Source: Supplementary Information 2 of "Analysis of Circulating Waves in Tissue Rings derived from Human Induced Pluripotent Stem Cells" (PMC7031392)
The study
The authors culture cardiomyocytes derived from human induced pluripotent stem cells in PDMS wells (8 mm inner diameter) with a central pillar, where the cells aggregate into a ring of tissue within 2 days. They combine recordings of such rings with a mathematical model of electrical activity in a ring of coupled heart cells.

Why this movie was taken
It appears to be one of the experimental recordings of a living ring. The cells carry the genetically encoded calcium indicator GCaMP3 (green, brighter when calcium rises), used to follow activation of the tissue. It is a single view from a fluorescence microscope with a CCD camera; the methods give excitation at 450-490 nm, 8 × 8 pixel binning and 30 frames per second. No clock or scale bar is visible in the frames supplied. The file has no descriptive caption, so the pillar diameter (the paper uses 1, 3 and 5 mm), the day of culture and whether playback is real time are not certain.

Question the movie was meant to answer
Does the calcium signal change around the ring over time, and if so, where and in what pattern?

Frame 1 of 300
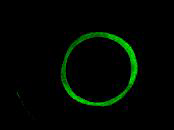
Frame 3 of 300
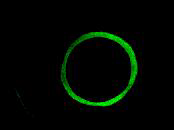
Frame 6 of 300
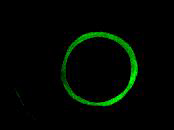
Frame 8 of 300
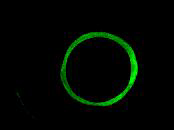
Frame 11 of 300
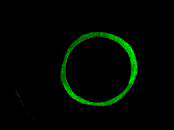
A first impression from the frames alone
The fronts slow in the same place every lap, beyond the widening of the band rather than at it. The earlier timing (notes) gives about 3.7 frames for a front to cross a ninth of the ring in the upper thick flank, against about 1.7 in the lower-right and upper-left tissue. Going with the wave, the band narrows at the lower right and widens into the thick flank. A source-sink mismatch should delay the front mainly at that widening, yet the front is fast just before it and slowest further up. Simple geometry is therefore an incomplete explanation. A local patch of weaker gap-junction coupling, a different cell alignment, depolarised cells with fewer available sodium channels, or admixed non-muscle cells would fit as well (inference). A slower calcium upstroke in thick tissue could also mimic slow conduction, because GCaMP3 does not report voltage. If conduction really is slow there, this stretch may be where a front would first block, and it may help both waves fit in the loop.

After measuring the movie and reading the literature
Heart-tissue waves slow in the ring's widest stretch
In one ring of lab-grown human heart tissue, two circulating calcium waves slow about twofold at the same spot on every lap, inside the widest part of the ring; waves are also slower where the band is wider in a second ring but not in a third, and the cause is untested.

What cannot be tested here comes first: reversing the waves in one ring, voltage, depth and staining. The cause of the slowing is therefore open.

The slowing itself is real in this ring. I folded all 28.5 beats onto a 10.516-frame period and measured timing along the curved midline. Two waves circulate counter-clockwise. Between about 10 and 40 degrees above 3 o'clock each front needs 0.9-1.0 frame per thirty-sixth of the ring, against 0.36-0.44 at upper left and in parts of the lower right. The slowest point lies at 24-34 degrees in 7 of 7 time blocks, and both waves give the same profile. Onset, half-rise and peak agree, and the calcium rise there is no longer than elsewhere. A simulated uniform wave with the same brightness comes out flat and a planted slow patch is recovered.

The geometry claim needs narrowing. The band widens from 324 to about 4 degrees, where speed is near average, not fast. The slow stretch starts as the widening ends and lies on the widest plateau. This displacement is seen in 1 of 3 rings: Supplementary 3 has its slowest place on a width peak with zero lag, and across the whole main ring delay even leads width by one segment.

Across rings, delay follows width in 2 of 3 (r=0.74 main, 0.66 Supplementary 3) and the rate of widening in neither of those two. The third, smallest ring gives -0.11 with width and leans weakly toward widening rate. The main-ring p-value is 0.028 or 0.056 depending on the null. Supplementary 3 runs clockwise, so the link is not tied to one rotation direction, but ring and direction are confounded. Width accounts for about half of the main-ring variation; the patch at 14-34 degrees is slower than its width predicts by 1.8 residual SDs, suggestive only.

So simple source-sink delay at the visible widening is an incomplete account of this ring, as the first reader argued, but a hidden depth step is not excluded. Alignment, coupling, excitability and a longer path in depth remain guesses. Thickness alone should not change speed in flat uniform tissue (simulation).

The paper gives speed over the whole perimeter; Fig. 2a shows matching activation maps without local speeds. The nearest papers opened report slowing at thin-to-thick steps in infarcted heart and average speed and width in the same rings. What is new is a local speed profile in such a ring: a new case of a known kind, of moderate interest.

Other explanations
1) Source-sink delay at the widening. FOR: the slow stretch starts within about 10 deg of the end of the widening; a hidden depth step could lie further on; the 1-mm ring leans this way (delay against widening rate r=0.32, p=0.14; 0.51 with onset times, not significance-tested). AGAINST: no relation to widening rate in 2 of 3 rings; near-average delay on the widening itself; gradual, less than twofold width change. About 20 % as main cause in this ring.
2) Slow calcium upstroke. AGAINST: 20 %-to-peak rise at 14-44 deg is 2.5-2.9 frames, within the 2.5-3.1 seen elsewhere; onset gives the same delays. Caution: at 30 frames/s the rise spans only about three frames, and voltage-to-calcium latency is unmeasured. About 5 %.
3) Brightness, clipping, motion or image-frame bias. AGAINST: flat synthetic control; small motion; angle profiles of main and Supplementary 3 uncorrelated (0.00). Codec not modelled. Under 3 %.
4) Longer local path out of the focal plane. Not testable in one view; would need about twofold extra length. About 7 %.
5) Locally longer recovery giving slower fronts. AGAINST: half-height calcium duration does not follow delay (-0.04, -0.16, 0.05), and duration at 20 % height goes the opposite way in the two larger rings (-0.36, -0.30). Calcium duration is only a proxy. About 10 %.
6) Inner edge leading in a wide band. AGAINST: would speed the wide midline; inner and outer edges are within about 0.1 frame there, though up to 0.24 frame apart elsewhere.

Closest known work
Nearest for the physics: PMC4533242 (opened in passages), canine infarct border zone; slowing or block where tissue goes thin-to-thick along the travel direction. Same: geometry sets slow sites in re-entry. Differs: slowing at a steep transition, whole heart.
Nearest for the preparation: PMC7070090 (opened in passages), same group and rings; mean wave speed (about 2 cm/s), ring width by day, activation maps; non-circular templates noted as less homogeneous. No local speed in the passages read; its figures and supplements were not viewable.
PMC6215968 (opened in passages): simulation; thickness has no effect at zero curvature, slower or faster with curvature.
PMC6946709 (opened in passages): ring-shaped hPSC tissue with re-entry; mean velocities, no ring profile found.
PMC13710728 (opened in passages): engineered heart tissues; suggests morphology, fibre orientation and thickness may set rotor sites.
PMC10850789 (opened in passages): closed-loop hiPSC tissue; average velocity only.
PMC1501102 (abstract only): atrial flutter has a fixed slow isthmus.
Left as new: a measured local speed profile in this type of ring, with slowing on the wide plateau instead of at the widening in one ring, and a width link in 2 of 3.

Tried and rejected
Slow upstroke or peak-only effect (onset and half-rise agree). Brightness or clipping bias (synthetic uniform wave flat). Motion (at most 0.2 px). Alternation between waves (A/B r=0.99; subharmonic 0.0106 against 0.0095 off-peak). Fixed image-frame bias (angle profiles uncorrelated). Widening rate as predictor (no support in 2 of 3 rings; weak lean in the third). Calcium duration (no or opposite relation). Relative calcium amplitude falls where delay is long (r=-0.62 main, -0.66 Supplementary 3, -0.28 Supplementary 1): a weaker transient in slow tissue is possible, but background offset and display scaling are unknown, so this is left open. 'Where a front would first block' and 'helps both waves fit': not testable, the rhythm is steady throughout this movie.

